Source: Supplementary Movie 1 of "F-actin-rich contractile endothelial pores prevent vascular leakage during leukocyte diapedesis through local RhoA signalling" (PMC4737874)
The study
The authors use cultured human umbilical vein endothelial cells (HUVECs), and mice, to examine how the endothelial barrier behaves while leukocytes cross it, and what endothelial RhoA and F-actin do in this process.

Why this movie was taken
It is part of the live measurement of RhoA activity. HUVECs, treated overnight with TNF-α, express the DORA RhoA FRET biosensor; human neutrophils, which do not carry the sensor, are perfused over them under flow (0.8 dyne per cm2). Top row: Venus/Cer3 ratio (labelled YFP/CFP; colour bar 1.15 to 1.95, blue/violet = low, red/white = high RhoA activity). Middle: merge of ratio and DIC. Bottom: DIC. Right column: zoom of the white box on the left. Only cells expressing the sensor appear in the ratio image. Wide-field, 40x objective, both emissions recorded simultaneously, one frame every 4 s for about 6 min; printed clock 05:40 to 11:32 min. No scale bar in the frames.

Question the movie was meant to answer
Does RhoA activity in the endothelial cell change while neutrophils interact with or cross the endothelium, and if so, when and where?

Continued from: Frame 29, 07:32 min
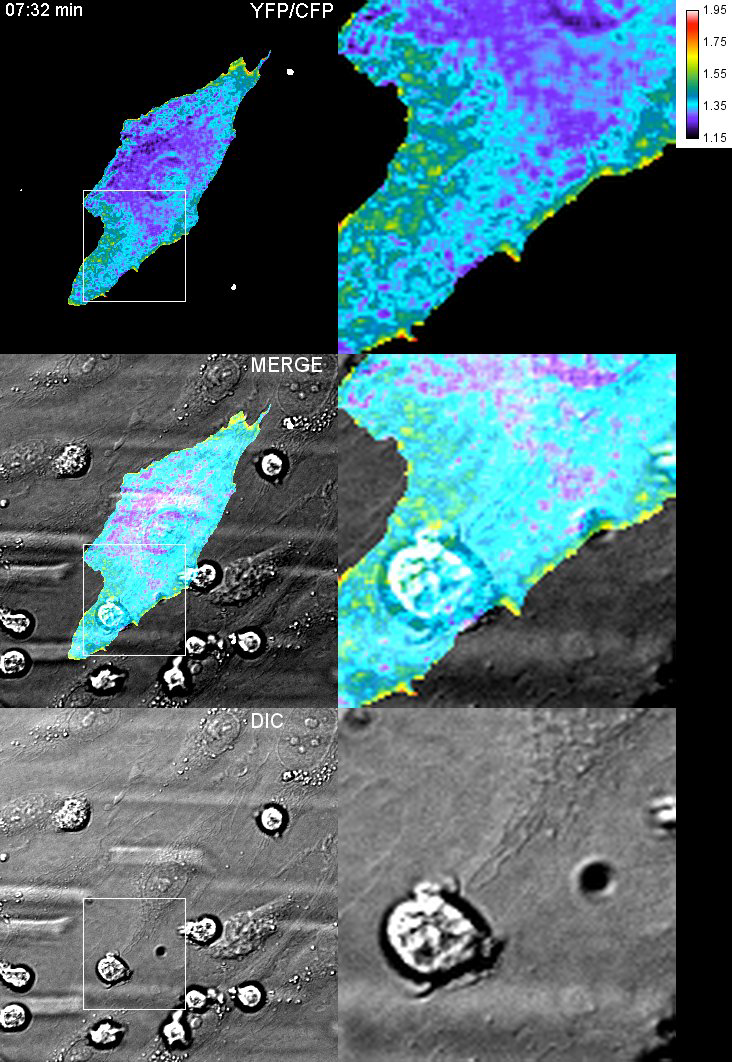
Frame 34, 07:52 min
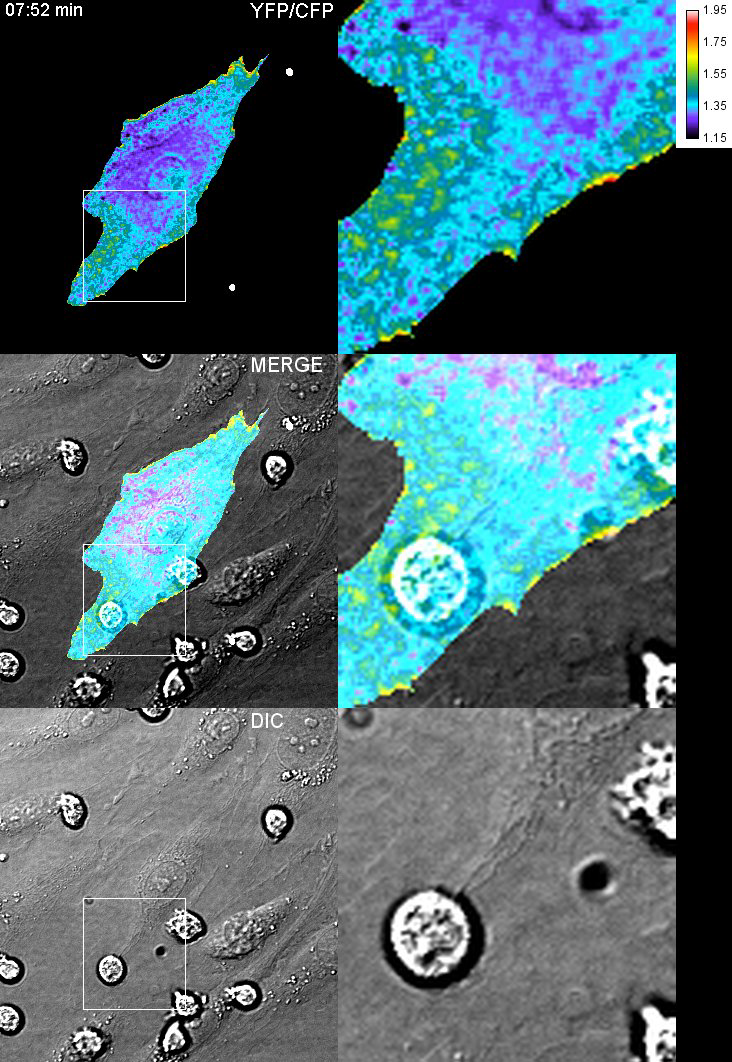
The first neutrophil abandons its probing, while a different one crawls onto the sensor-bearing HUVEC. The first withdraws its downstream tuft by 07:36 and its last small ruffles by about 07:48, leaving a smooth, refractile sphere still held against flow. No flat patch remains where the tuft was, so that site now looks like a failed probe rather than entry. Its actin protrusions probably collapsed while integrin bonds persisted.

The other neutrophil, formerly just beyond the opposite margin, advances steadily by about half a cell diameter in 20 s over that margin and becomes broad and ruffled at its front. This directed movement fits integrin-dependent crawling; its brightness and coarse texture suggest it is still apical.

Endothelial RhoA shows no ring around either cell. The concave flank stays moderately active well beyond the first neutrophil. A high-ratio streak appears on the rim near the crawling cell, with slightly raised values beside it. This could be early local activation, but thin-edge flicker or optical distortion is equally plausible until it persists.

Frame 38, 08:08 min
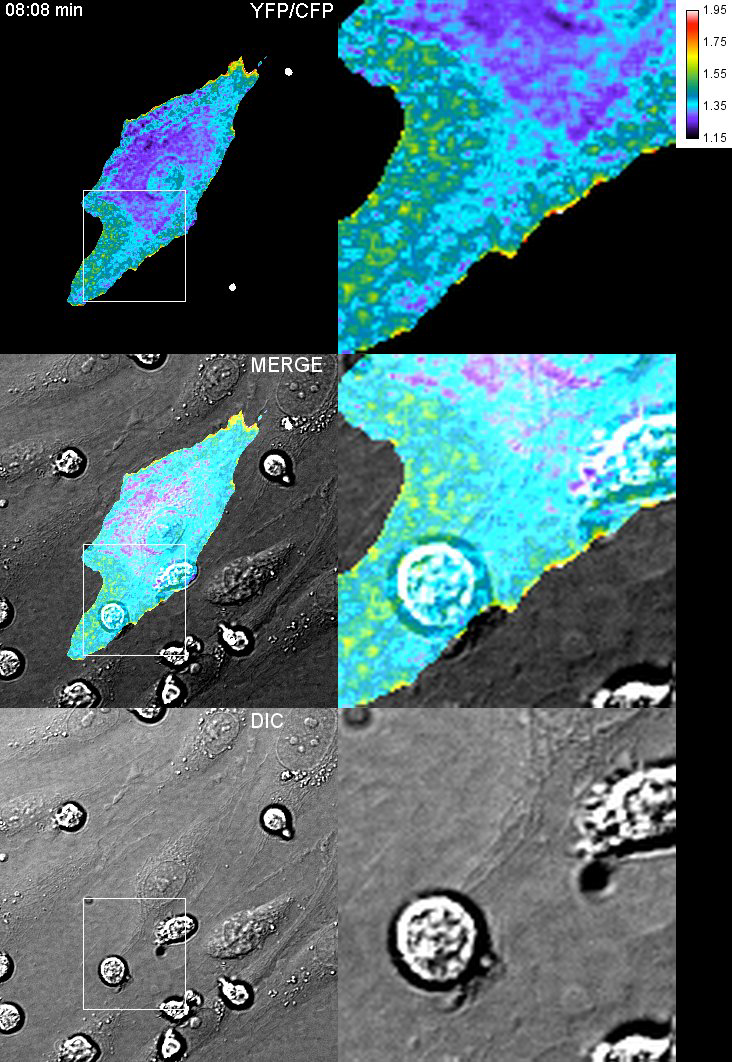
Both neutrophils on the sensor-bearing HUVEC are remodelling their actin, and the first resumes probing its earlier site. From about 08:00 it pushes dark-edged projections from its downstream side, which by 08:08 form a low-contrast, ruffled patch reaching across the HUVEC's opposite margin. Returning to one margin site suggests that it senses a favourable spot there, probably a junction. A first foot entering is possible, but the body remains round and fully refractile, so crossing is unproven.

The crawling neutrophil changes from broad to elongated, sending a granular, ruffled front along the same margin toward the tail. This fits a polarised, integrin-supported leading edge, still apparently apical.

Endothelial RhoA shows no ring or focus at either cell. The high-ratio rim streak weakens by 08:00, then a bright spot reappears nearby, which favours edge flicker over sustained activation. Slightly higher flank values extend well beyond the neutrophil, and low-ratio pixels beside the renewed protrusion come and go, so local inactivation is unproven.

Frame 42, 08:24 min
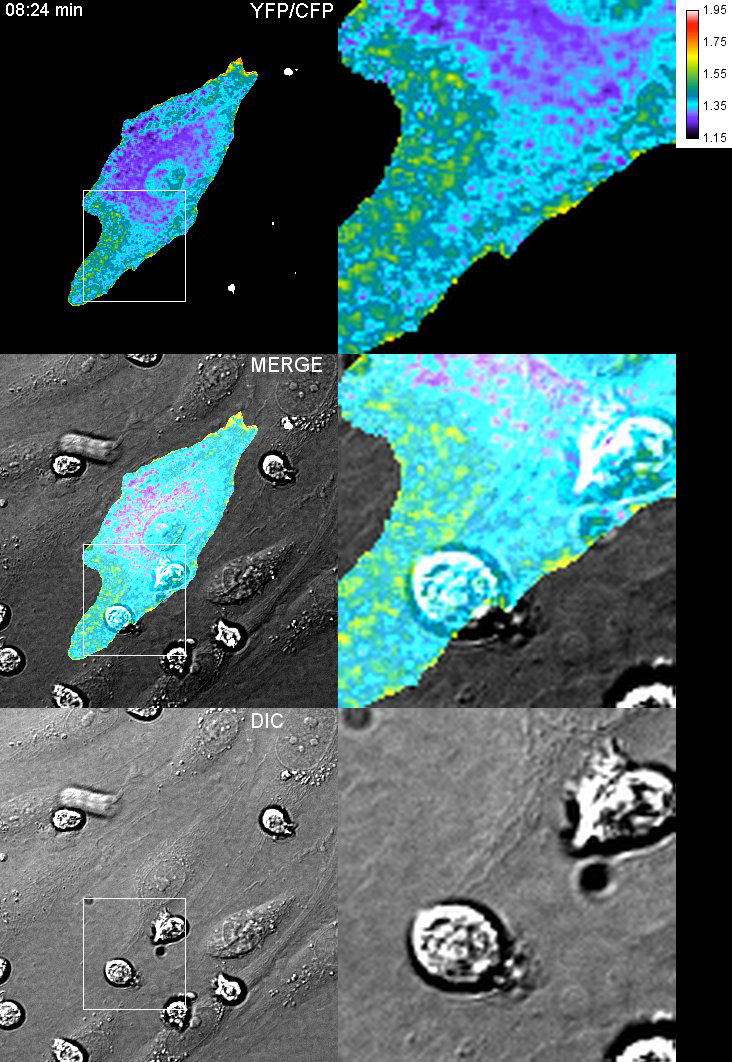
The first neutrophil turns its probing into a more polarised push toward the HUVEC's opposite margin. Its body changes from round to a tapered oval and edges toward the protrusion, which lengthens over the margin by 08:20 and becomes granular and lobed by 08:24. Actin assembly at this front probably now draws the body along, the first net movement toward this site since probing began. Entry through a junction is more plausible, but the body stays refractile and no part is clearly beneath the endothelium.

The crawling neutrophil reorients. It shortens its ruffled front along the margin by about 08:16, then from 08:20 extends a new projection toward the HUVEC's centre, as expected when a cell replaces one leading edge with another. A dark round body beside it stays put as its edge moves away, so debris or a shed fragment is likelier than a foot.

Endothelial RhoA forms no ring or focus at either cell. The concave flank has crept up from about 1.43 at 07:40 to about 1.455 and holds there, but the rest of the cell rises by about half as much, and the margin under the first neutrophil stays at its starting level. Polarisation without confirmed crossing therefore still yields no clear local activation.

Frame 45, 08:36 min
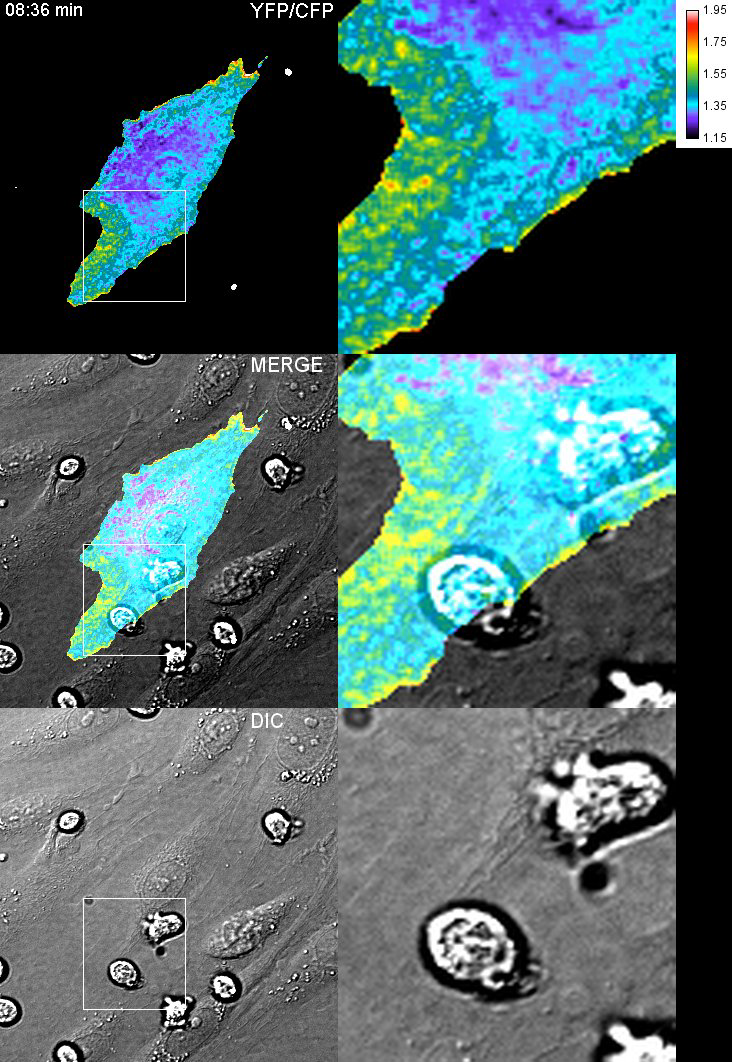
A neutrophil on neighbouring endothelium, beyond the sensor cell's concave side, begins to cross, the first clear entry in this movie. By 08:28 a thin, smooth lobe has spread from under its refractile body, and by 08:36 granular cytoplasm fills it, as expected when an actin-rich lamella enters beneath the endothelium and organelles follow.

The first neutrophil on the sensor HUVEC is not yet doing this. It draws its body toward its lobed front at the opposite margin; the protrusion thickens by 08:32, then by 08:36 is shorter, brighter and more continuous with the oval body. Rear contraction probably pushes the body toward an integrin-anchored front, but nothing shows entry. The crawling neutrophil spreads a ruffled, multi-lobed front toward the concave flank, still apparently apical.

Endothelial RhoA rises along the concave flank from 08:28, to about 1.50 by 08:32–08:36. This only regains the level seen just after 05:44, extends beyond the neutrophil, makes no ring and leaves the margin beneath it unchanged. Broad activation under edge tension is possible. The rim and upper flank brighten and the nuclear outline blurs at 08:36, so a focus shift could contribute.

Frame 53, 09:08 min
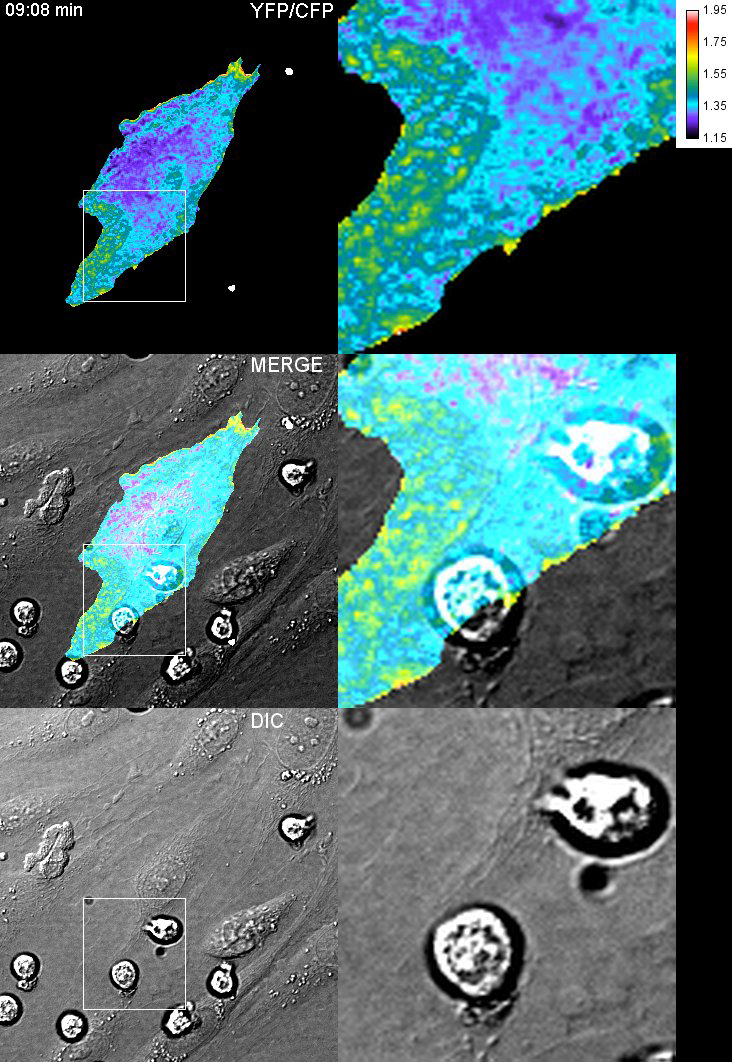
A neutrophil completes diapedesis through the neighbouring endothelium, the first completed crossing in this movie. Beyond the sensor cell's concave side, its refractile body shrinks as the flat part divides into granular lobes and expands, and by 09:04 the whole cell is low-contrast and lobed, as expected once it spreads beneath the endothelium. Transfer has taken nearly 40 s since the lamella became clear at 08:28, probably as actin pulls the body through a narrow opening. No sensor reports there, so this crossing says nothing about RhoA.

On the sensor HUVEC, the first neutrophil rounds again while a thin, low-contrast fringe grows past the opposite margin by 09:04. This could be a first foot, but its body keeps its size and refractility. The crawling neutrophil draws in its rear, then narrows its front to a point, still apical.

The HUVEC's flank stays raised, fluctuating near 1.49 until about 09:04 before easing to 1.47, still above its 08:24 level. It outlasts the 08:36 focus change, so a modest, broad rise is credible, though it does not single out the neutrophil. A tiny high-ratio spot on the marginal spur beside the first neutrophil persists from 09:04 to 09:08, but thin-edge error remains possible.

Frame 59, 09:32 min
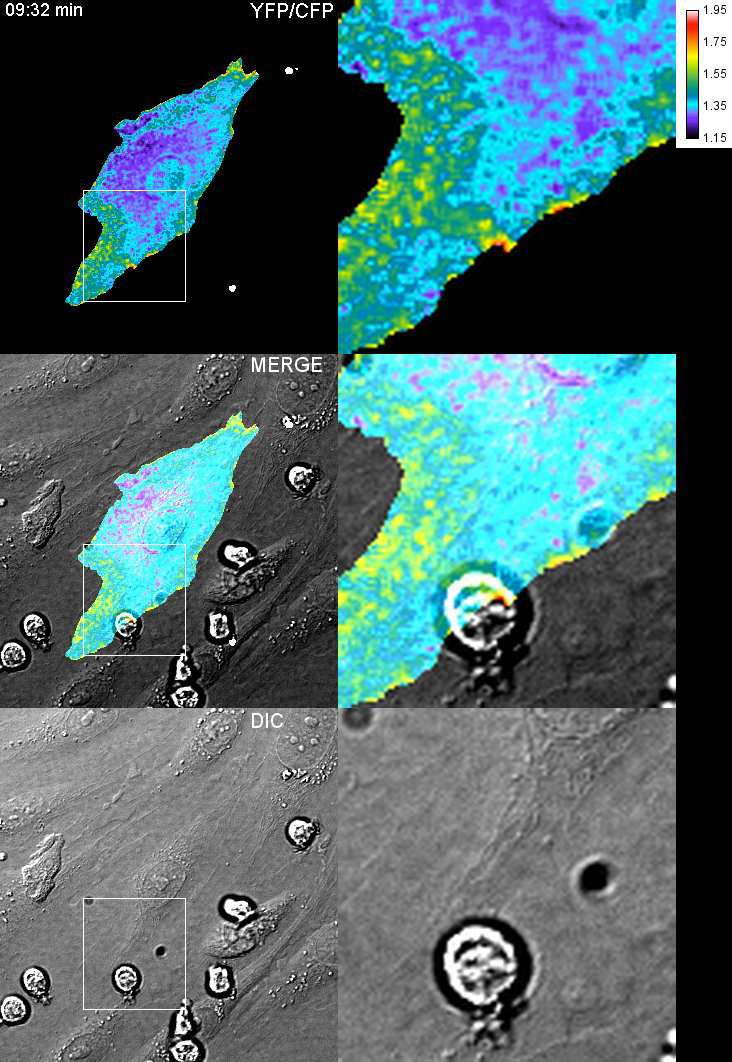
The first neutrophil shifts its body slightly over the HUVEC's opposite margin, behind a persistent granular fringe that now looks more like an entering foot. It tapers toward this site until about 09:24, then rounds by 09:32 as the fringe thickens. Actomyosin contraction is probably moving it over a junctional site, but the large refractile body shows crossing is incomplete.

Beneath it, sensor ratio rises at the margin. The spot is weak around 09:16, stronger by 09:24, and at 09:32 joined by another along the rim, with slightly raised values inward. This is the best candidate yet for local RhoA activation, though thin-edge or optical error remains possible.

The crawling neutrophil leaves after 09:16, travelling about two cell diameters in 8 s before stopping on neighbouring endothelium. That speed suggests detachment and recapture; its pointed "front" was probably a remaining attachment. The dark body stays, favouring debris. The transmigrated neutrophil remains flat and elongates, consistent with subendothelial crawling.

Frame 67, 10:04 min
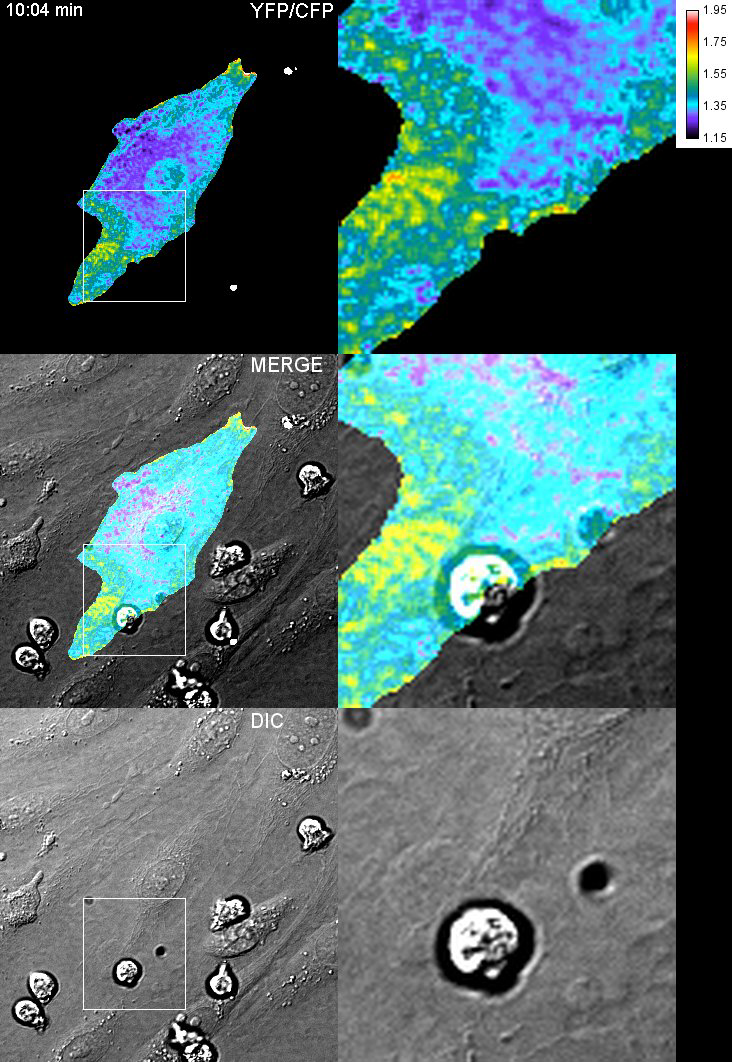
The first neutrophil withdraws its outer fringe and begins to enter on the other side, beneath the sensor-bearing HUVEC. The fringe shortens from 09:36 and is almost gone by 09:44, so it was probably a failed apical probe and not the foot I suspected. The body flattens into a broad oval and draws back onto the tail. From about 09:50 a very faint, smooth arc appears just beyond its inner rim; it is clear by 10:00 and advances to 10:04 as the refractile body starts to shrink. This fits a thin, actin-rich lamella spreading under the endothelium. A small blunt bulge remains on the outer side.

Endothelial RhoA now rises at this site. The margin under the neutrophil climbs from about 1.38 before 09:30 to 1.42 by 09:36 and 1.44 by 10:04, so the rise starts some 15 s before the lamella can be seen, although an earlier foot could be hidden under the body. The brightest rim spot fades by 10:04 as the edge there becomes indented, while the area between the passage and the concave flank brightens from 10:00.

The transmigrated neutrophil moves on by about one body diameter, flat with a drawn-out rear, supporting subendothelial crawling. Another, on neighbouring endothelium, turns broad and granular, possibly beginning to spread.

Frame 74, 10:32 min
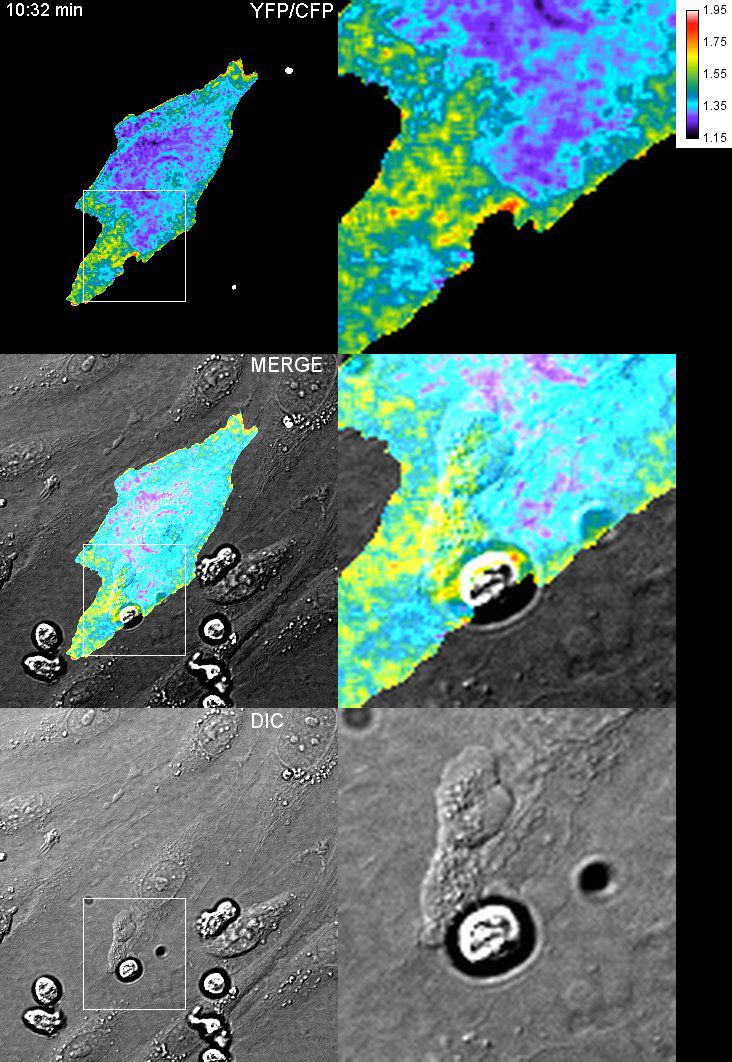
The first neutrophil is now visibly crossing, with its route leading beneath the sensor-bearing HUVEC. The faint lamella on its inner side, opposite the blunt bulge, advances steadily; the bulge is gone by 10:20. The lamella becomes a broad, smooth lobe by 10:24, then fills with granular cytoplasm and extends about two body diameters by 10:32, while the refractile body has lost roughly a third of its area since 09:40. Probably the actin-rich lamella entered first and the organelles follow through a narrow opening at the indented margin.

Endothelial RhoA responds more convincingly. Activity at the passage climbs from about 1.44 to 1.51, and the patch between it and the concave flank from about 1.53 to 1.56, while the outer edge of the flank hardly changes and the HUVEC away from the neutrophil stays level. The endothelium over the advancing lamella also rises, from about 10:12. A marginal high-ratio spot at 10:20, weaker at 10:24, strengthens by 10:28–10:32 into a partial rim around the remaining body. This suggests RhoA activation around the passage and the entering cell, although optical distortion and thin edges could contribute, and the tail-side margin stays low.

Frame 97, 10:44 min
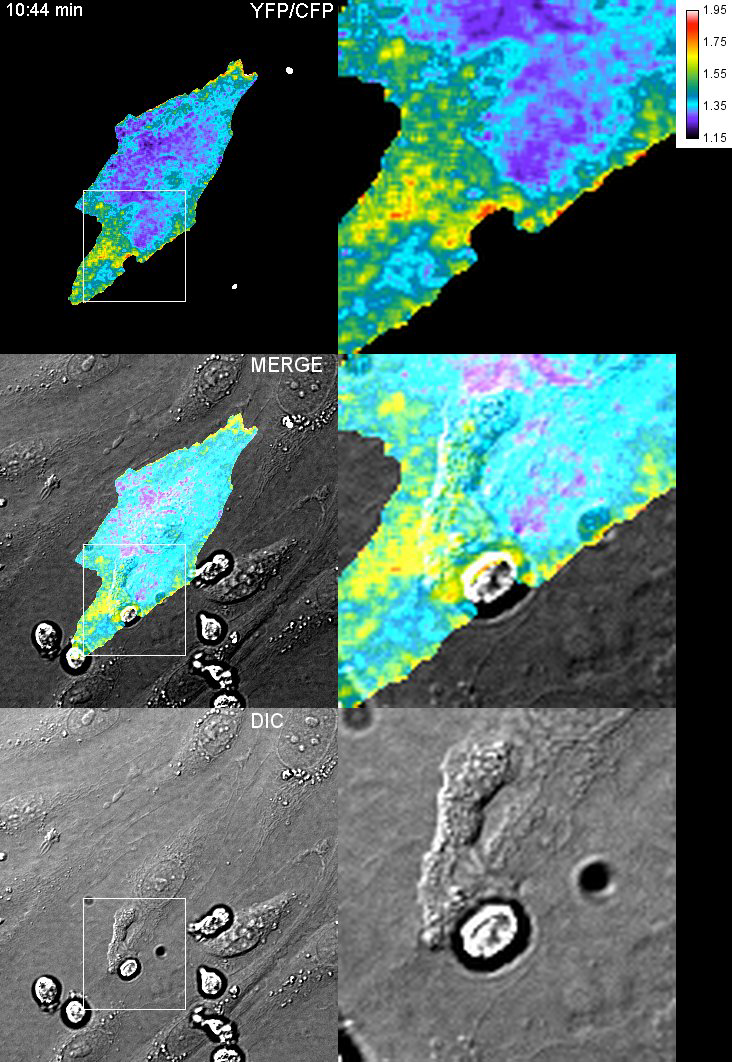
The first neutrophil is still partway through, feeding its contents beneath the sensor-bearing HUVEC. The flat part's tip advances only slightly, but it narrows from a broad two-lobed lamella to a curved, densely granular column, while the refractile body shrinks slightly and remains oval. Fast leading-edge spreading has probably given way to slower, contraction-driven transfer of cytoplasm and nucleus through a narrow opening, though the nucleus cannot be identified here.

Endothelial RhoA strengthens around this passage. By 10:40 the high-ratio spot lengthens along the inner edge of the indentation toward the tail side, and at 10:44 it persists as a slightly weaker, broken arc joined to the raised flank patch. This persistence makes local activation more credible; ROCK-driven actomyosin could tighten the endothelium around the neutrophil, but force itself is not shown. The arc remains incomplete, with a low-ratio tail-side corner, and the overlying refractile body could still distort values.

By 10:44, another neutrophil contacts the HUVEC's tail tip, probably relocated from a nearby attached pair.

